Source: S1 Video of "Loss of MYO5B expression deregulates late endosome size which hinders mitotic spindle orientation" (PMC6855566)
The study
The authors ask whether myosin Vb, a motor protein associated with recycling endosomes and encoded by MYO5B, plays a part in mitotic cell division. They compare wild-type human intestinal epithelial Caco2 cells with Caco2 cells in which MYO5B was knocked out by CRISPR-Cas9.

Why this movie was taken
It is the wild-type control of a pair used to time cytokinesis; the knockout is in a separate video. It is a single panel of living, untreated Caco2 wild-type cells expressing β-tubulin-GFP (green, microtubules) and histone2B-mCherry (red, appearing orange where it overlaps green; chromosomes and nuclei). Imaging was by laser scanning confocal microscope with a 40x oil objective; the methods give one image every 6 to 8 min. The printed clock, lower right, runs from 0 to about 5 h 30 min. The scale bar, lower left, is labelled 2 µm. An arrow added by the authors marks the cytokinesis bridge.

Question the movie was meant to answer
How does division proceed in a wild-type cell, and how long does the tubulin-positive cytokinesis bridge last?

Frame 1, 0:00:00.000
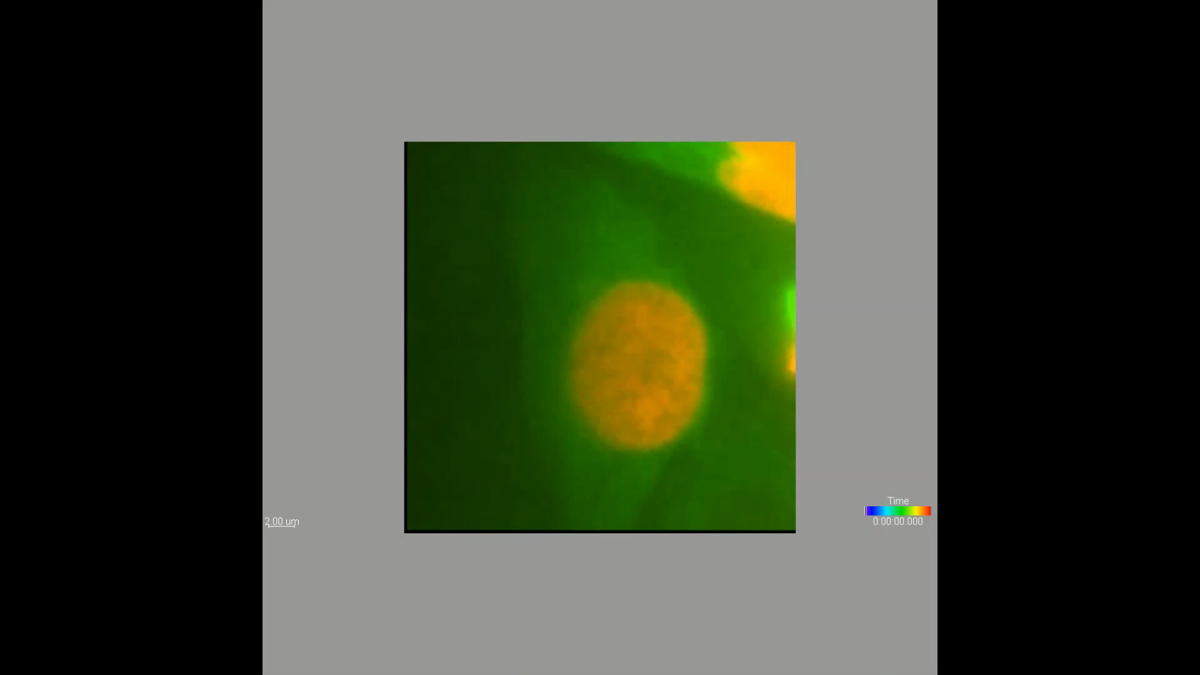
The central Caco2 cell has not yet entered visible mitosis: its chromatin still fills a smooth, oval nucleus about 10 by 13 µm, and β-tubulin-GFP is spread dimly through the cytoplasm and largely kept out of the nucleus, as expected while the nuclear envelope is intact. The histone2B-mCherry is mottled but shows no separate chromosomes, and there are no bright tubulin foci that would mark maturing centrosomes. The cell is therefore in interphase, probably G2 given what the movie was made to show, though very early prophase is hard to exclude.

Caco2 cells are intestinal epithelial cells that grow as an adherent sheet. When such a cell divides, its microtubules are rebuilt into a spindle that separates the chromosomes. An actomyosin ring then pinches the cell in two, packing the remaining midzone microtubules into a bridge. In other cultured cells, recycling endosomes deliver membrane and regulators to that bridge, and ESCRT-III severs it. Myosin Vb works on recycling endosomes, so its loss might disturb division; this wild-type cell sets the normal timing.

Neighbours express the reporters at different levels. The one at the upper corner is much brighter, and the cell cut off at the side has concentrated tubulin beside histone, too little of it visible to stage.

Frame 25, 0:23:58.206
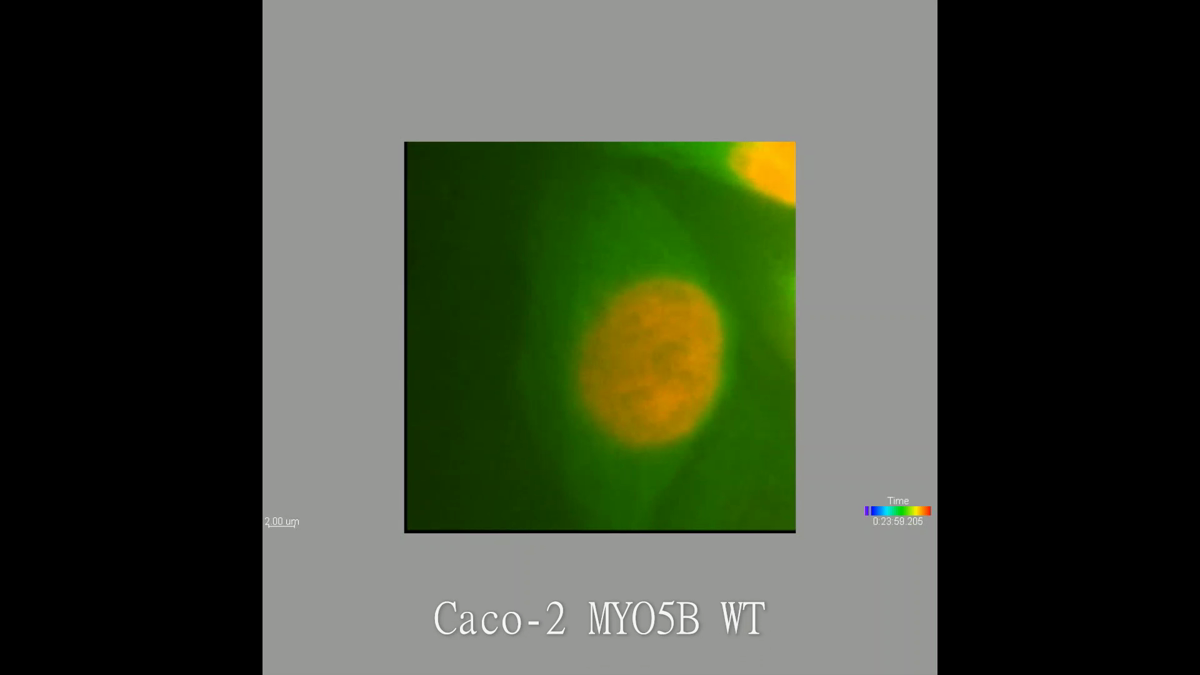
The Caco2 cell is still in interphase after 24 minutes. Its nuclear envelope appears intact, because the histone2B-mCherry keeps a smooth outline and β-tubulin-GFP stays largely outside it. The chromatin is no coarser than at the start: its mottling has kept the same contrast, so condensin has not visibly begun to pack the chromosomes. A faint dim patch near the centre of the nucleus could be a nucleolus or just a different optical plane. This fits G2 better than early prophase, although the reporters cannot show cell-cycle phase directly.

The nucleus has tilted by about 15° and moved about 1 µm toward the side neighbour, probably pulled or pushed by the cytoskeleton as cells in the sheet shift. The tubulin around it is a few per cent brighter and more rounded in outline, perhaps because the cell is thickening before mitosis, but no centrosomal foci or asters have formed.

The neighbour cut off at the side no longer shows its concentrated tubulin and histone. It may have moved out of view or changed its microtubules, and too little was visible to decide.

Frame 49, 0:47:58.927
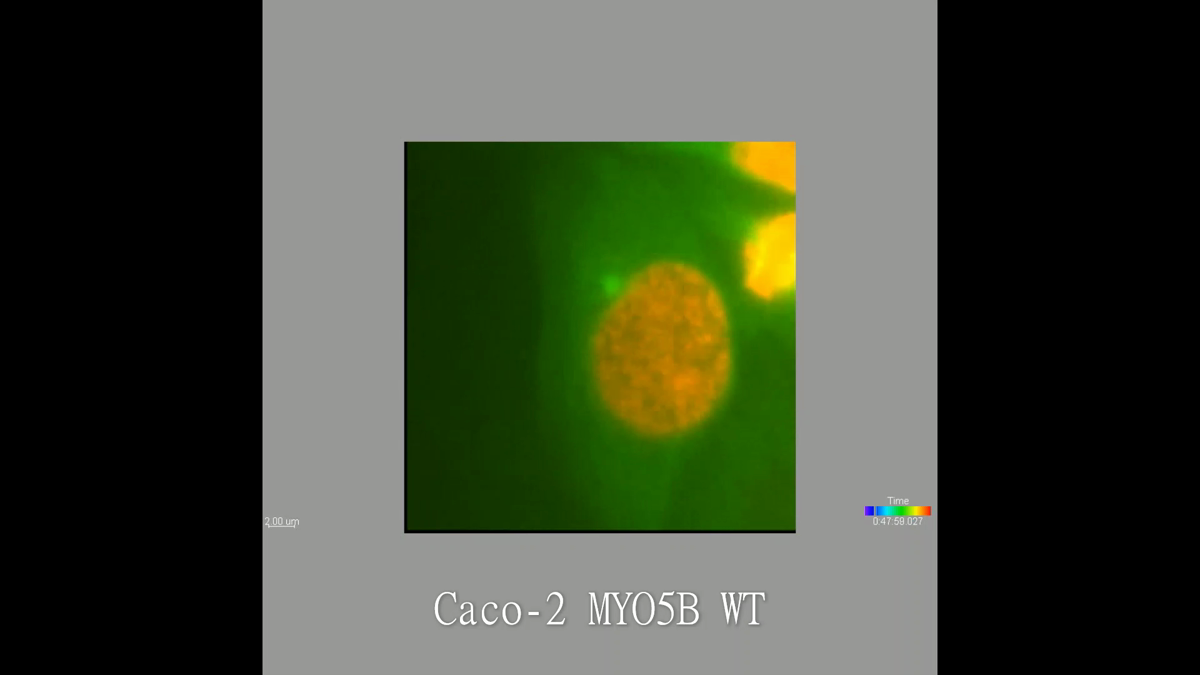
The Caco2 cell has now entered prophase: its chromosomes are condensing inside a nucleus that is still closed. The histone2B-mCherry changed little until about 42 minutes, then became coarsely granular over the last 6 minutes, which fits condensin packing the chromatin after Cdk1 activation. The change is too widespread for a shift of optical plane alone, and it supports the earlier guess of G2. The smooth outline and continued exclusion of tubulin argue that the nuclear envelope has not broken down.

A β-tubulin-GFP focus against the nucleus, hinted at from about 30–36 minutes, is now distinct. It is probably a maturing centrosome, gathering γ-tubulin to nucleate more microtubules. Only one is clear, so the pair may not have separated or its partner may lie out of plane.

A side neighbour has come into view since about 42 minutes, with compact, ragged-edged histone overlapping bright tubulin. It may be mitotic, but saturation and cropping prevent staging, and a dying cell is possible.

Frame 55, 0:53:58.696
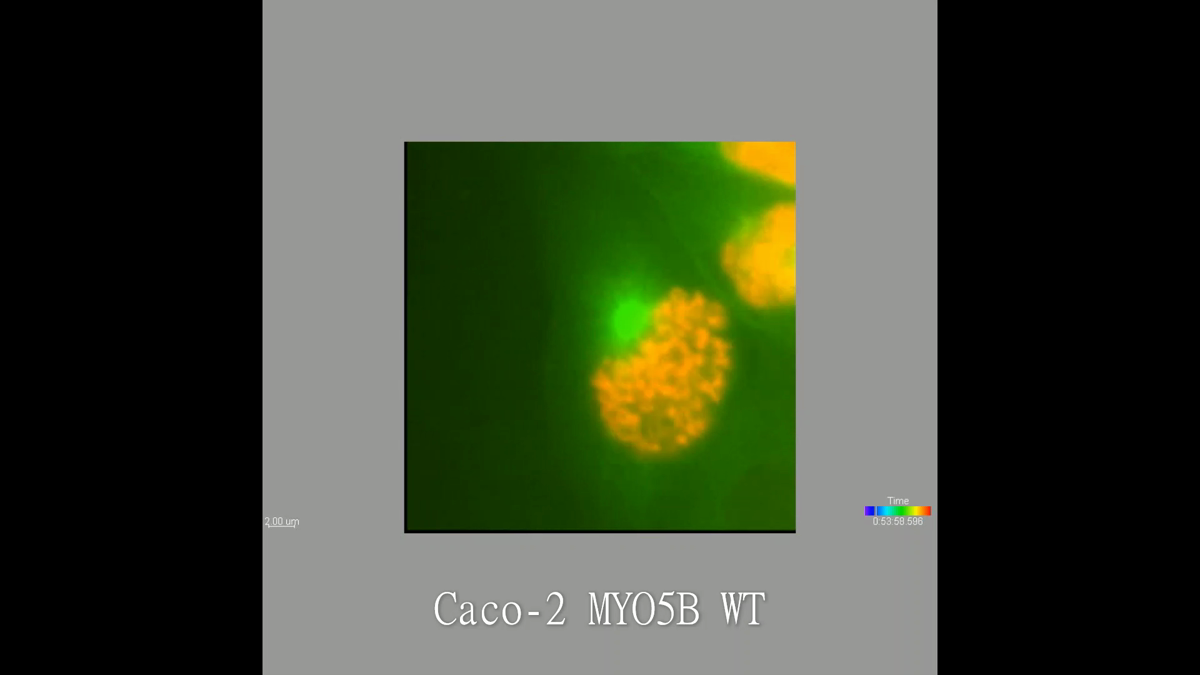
The Caco2 cell has reached late prophase, at or very near nuclear envelope breakdown. In 6 minutes its chromatin has gone from coarse grains to separate short rods and clumps with clear gaps between them, as condensin would compact it, and the smooth nuclear outline has become bumpy.

The centrosomal β-tubulin-GFP focus has grown into an intense aster over 2 µm wide, which fits a sharp rise in microtubule nucleation as γ-tubulin is recruited. The aster now sits in a dent in the nucleus. In other cells, dynein on the envelope pulls it toward the centrosomes and helps tear it, which probably explains the dent. Whether tubulin has entered between the chromosomes is unclear, so breakdown is not proven. Only one aster is visible: the centrosomes may still be together, or one is out of plane.

The side neighbour's histone now looks broader and rounder, with less overlapping tubulin. This makes cell death less likely, but its stage remains uncertain.

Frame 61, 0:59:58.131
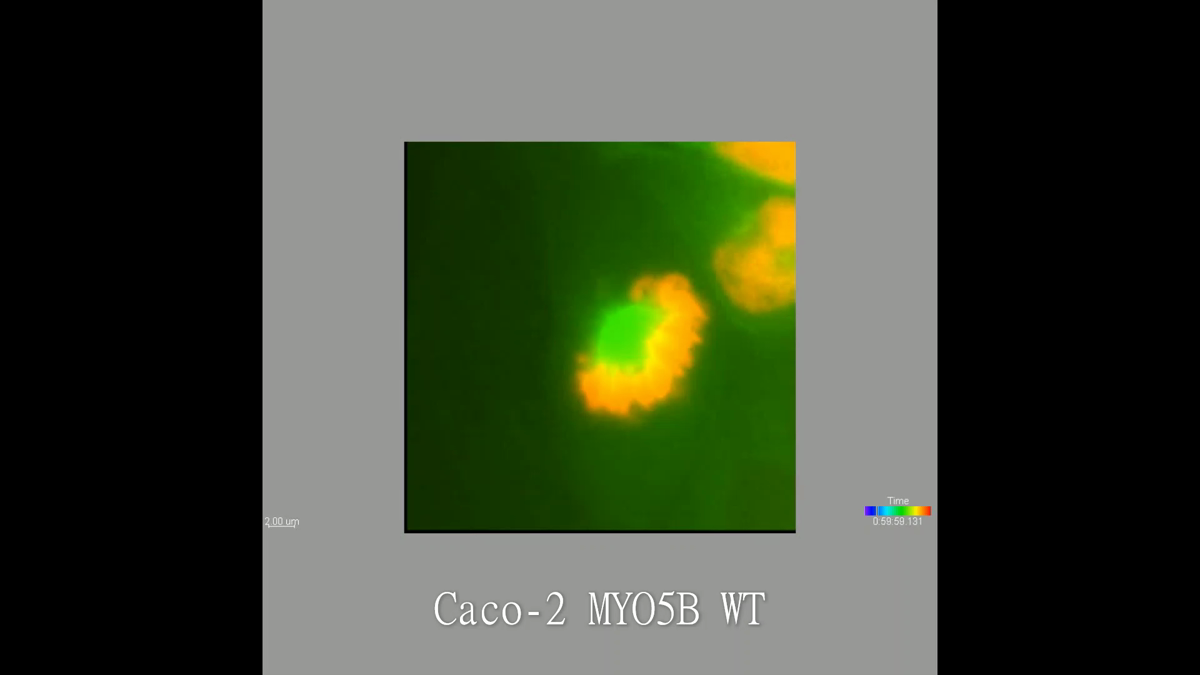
The Caco2 cell is now in prometaphase: its nuclear envelope has broken down and microtubules are capturing chromosomes. Within 6 minutes the histone2B-mCherry rods have left the oval nucleus and gathered into a thick horseshoe around the β-tubulin-GFP aster, which has grown into a mass about 4 µm wide. Tubulin overlaps the horseshoe's inner face, while the outer edge is serrated by what are probably chromosome arms. Kinetochores probably face inward on microtubules, with chromokinesins on the arms helping push them outward.

Two separate poles are still not visible. The spindle may be viewed nearly end-on, since early prometaphase chromosomes in other cells form a ring around it. Alternatively, the centrosomes may not have separated yet, making this a temporary monopolar stage.

The side neighbour's histone is now smoother and dented on one side. With its earlier compact form, this could be a daughter nucleus decondensing after division, but no sister is visible to confirm it.

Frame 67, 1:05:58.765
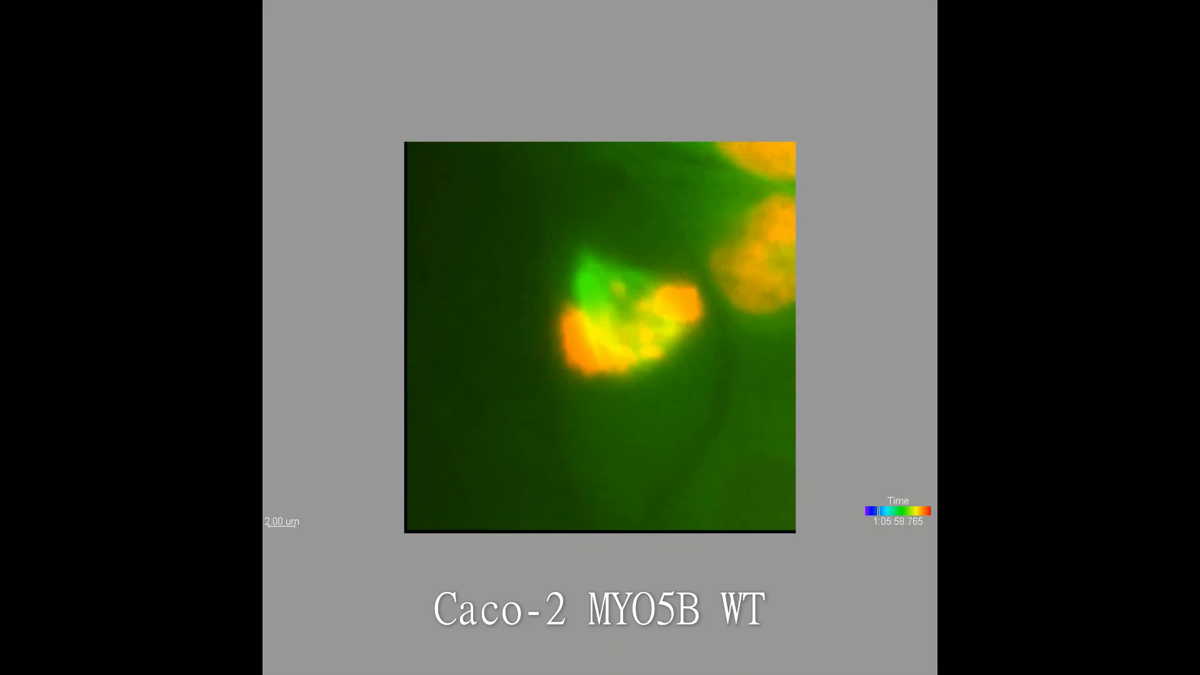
The Caco2 cell is still in prometaphase, but its microtubules are reorganising from a compact aster into a more spindle-like array. The β-tubulin-GFP has gone from a round mass to a wedge that tapers to a point, probably a pole focused by dynein and NuMA, and fans out towards the chromosomes. Tubulin also overlaps much more of the histone2B-mCherry, as expected if more microtubules now reach kinetochores, although overlap in depth could add to this.

The chromosomes have not aligned. The even horseshoe has broken into two dense masses joined by a thinner, tubulin-rich stretch, and a small histone fragment near the pole is probably a chromosome that has not congressed. The whole array has turned, so the spindle may be rotating or tilting. A second pole, perhaps hidden among the chromosomes, is still not clear, so bipolarity is unproven.

The side neighbour's nucleus has lost its dent and become rounder and mottled, which supports decondensation towards interphase.

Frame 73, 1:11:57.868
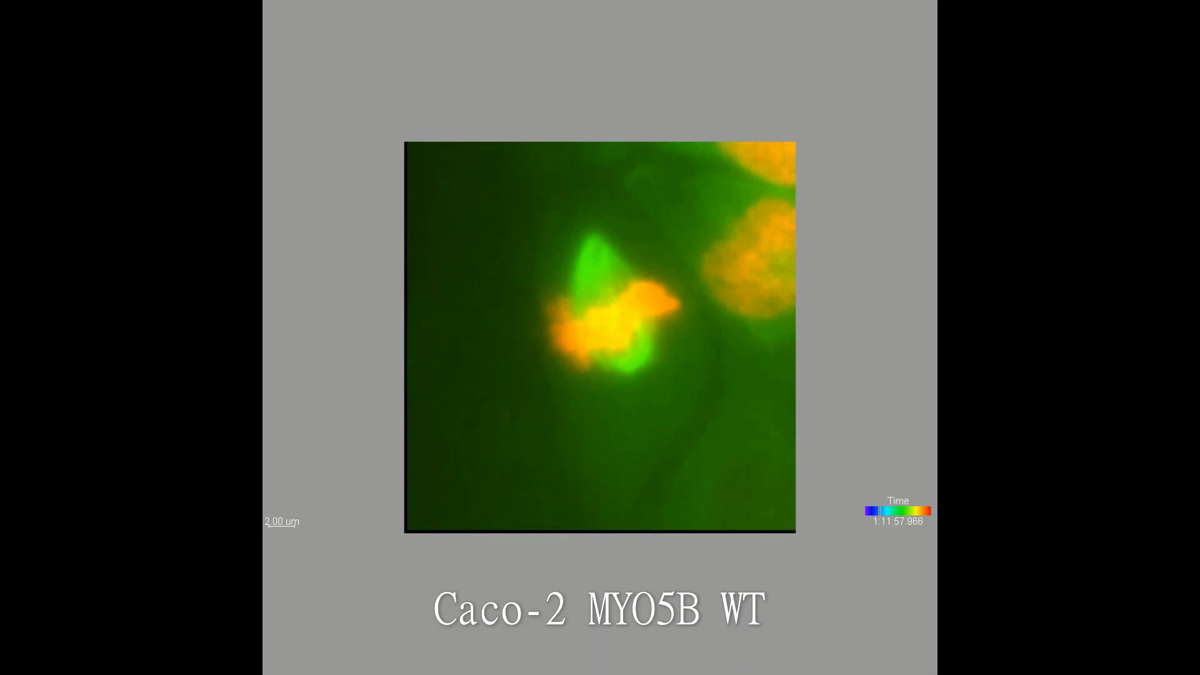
The Caco2 cell now has a bipolar spindle and is in late prometaphase, gathering its chromosomes towards a metaphase plate. A second β-tubulin-GFP pole has appeared across the chromosomes from the first, about 10 µm away, which settles the earlier doubt about bipolarity. Kinesin-5 sliding antiparallel microtubules apart probably helped separate the poles. The spindle may also have rotated into the optical plane, exposing a pole that was already there, and 6-minute sampling cannot distinguish these.

The histone2B-mCherry horseshoe has closed into a thick, uneven band across the spindle, and the separate fragment near the first pole is gone, so that chromosome has probably congressed. Microtubules pulling on sister kinetochores from opposite poles would drive this gathering. The band's ragged ends show that alignment is incomplete, and in other cells any unattached kinetochores would keep the spindle checkpoint holding off anaphase. One half-spindle looks shorter, from tilt or an off-centre plate.

The side neighbour's nucleus remains round and mottled, consistent with interphase.

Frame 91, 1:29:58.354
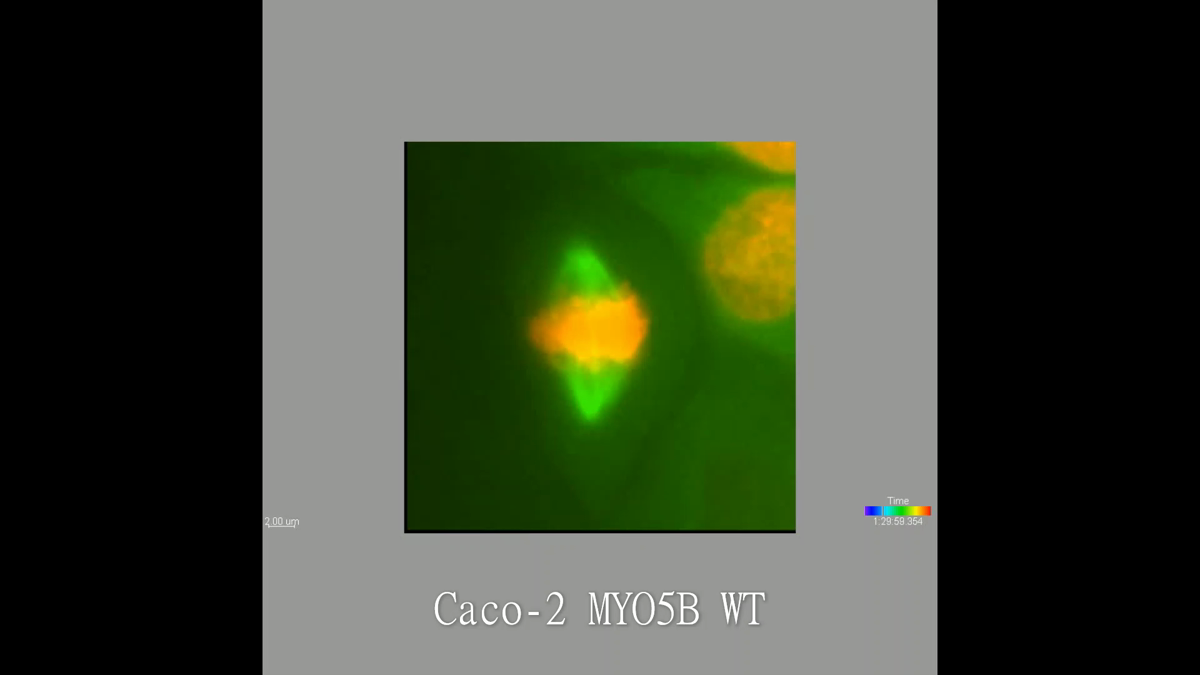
The Caco2 cell completed a metaphase plate and is now probably entering anaphase. The ragged histone2B-mCherry band straightened until, by about 1:24, it was a flat plate about 3 µm thick between poles of similar size. This suggests balanced attachment, about 24–30 minutes after envelope breakdown. The symmetry supports the earlier reading that the short half-spindle came from tilt or an off-centre plate.

In the last 6 minutes, the chromatin has thickened to 4–5 µm along the spindle and become about 2 µm narrower across it, while the spindle has lengthened from roughly 11 to 13 µm and turned by about 10°. If the checkpoint has been satisfied, APC/C-Cdc20 would have freed separase to cut cohesin, letting sisters begin to part as the spindle lengthens. No gap divides the histone into two sets, but the histone signal is saturated across the plate and would hide a narrow one. A metaphase plate tilted by the turn therefore remains possible. Two separate chromatin masses would settle it. There is no cleavage furrow or bridge yet.

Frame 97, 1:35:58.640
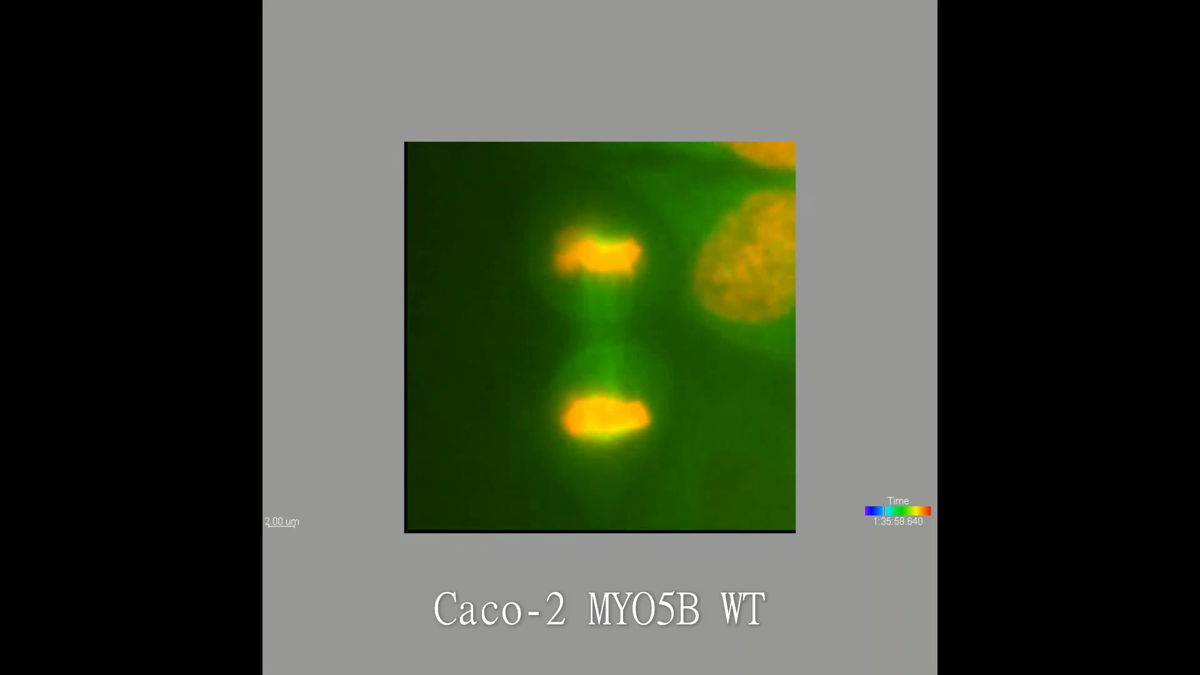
The Caco2 cell has gone through anaphase and is now in late anaphase to early telophase, with cytokinesis under way. Within 6 minutes its sister chromatids have parted into two compact histone2B-mCherry bars about 12 µm apart, each moving roughly 1 µm/min or faster. This makes early anaphase the likelier reading of the thickened plate in the previous frame. The bars lie almost at the poles, where only a thin rim of β-tubulin-GFP remains, so kinetochore microtubules have shortened (anaphase A). No chromatin lags between the bars, which argues against gross missegregation in this plane.

β-tubulin-GFP now extends between the bars in a faint midzone, probably organised by PRC1 and kinesins. The faint cytoplasm has become two lobes with a waist about 4 µm wide: the furrow is closing. Midzone centralspindlin probably activates RhoA there to drive the actomyosin ring. The midzone is dimmest at the waist, so its microtubules are not yet a dense bridge, and bridge timing has not clearly begun.

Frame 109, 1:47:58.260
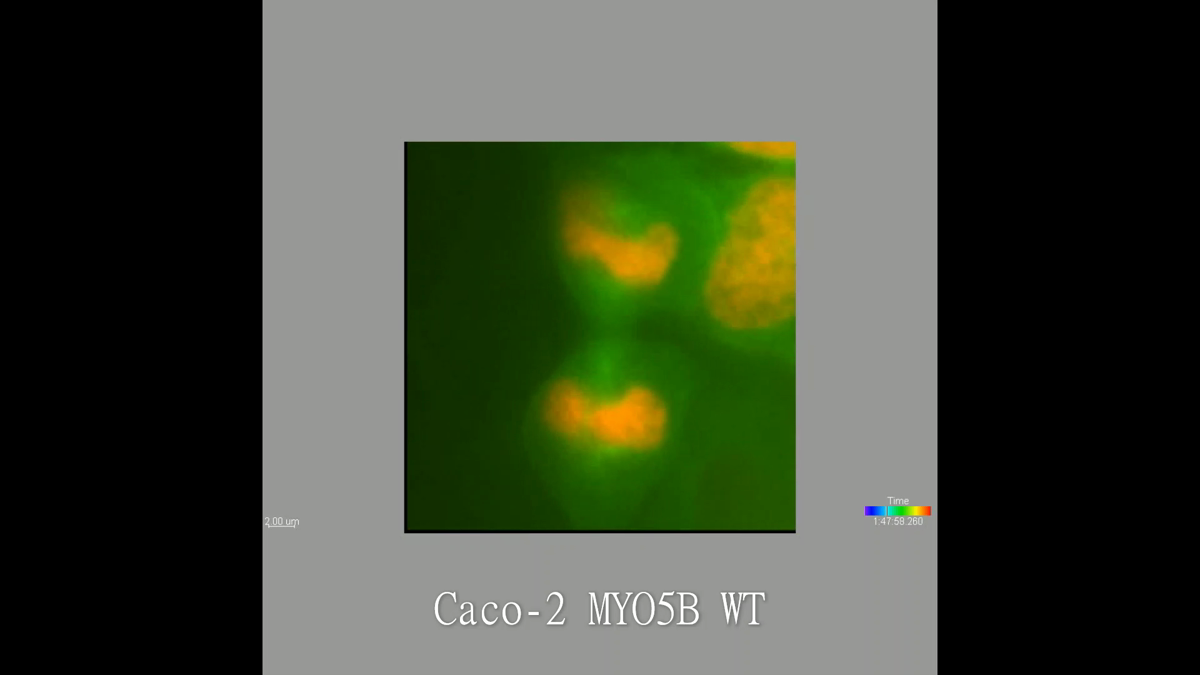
The Caco2 cell is now in telophase. Its daughter nuclei are starting to re-form while cytokinesis continues. The histone2B-mCherry masses have stayed about 12–13 µm apart, so chromosome separation is essentially over. The flat bars have curved, broadened from about 7 to 8–9 µm and become dimmer and softer-edged, as expected if chromatin is decondensing after Cdk1 inactivation. Envelope membrane is probably closing over it, but neither reporter shows this.

β-tubulin-GFP has faded around the chromatin as the half-spindles disassemble. One daughter nucleus bends around its pole-side tubulin. The other has two lobes, with tubulin reaching into the cleft from the midzone, perhaps because remaining microtubules delay closure there.

Midzone tubulin tapers from both daughters towards the waist, where the furrow persists and may be narrower. It remains dim there, partly perhaps because the waist is out of focus, and no dense, thin bridge has formed. Bridge timing therefore still has no clear start, and abscission is not shown.

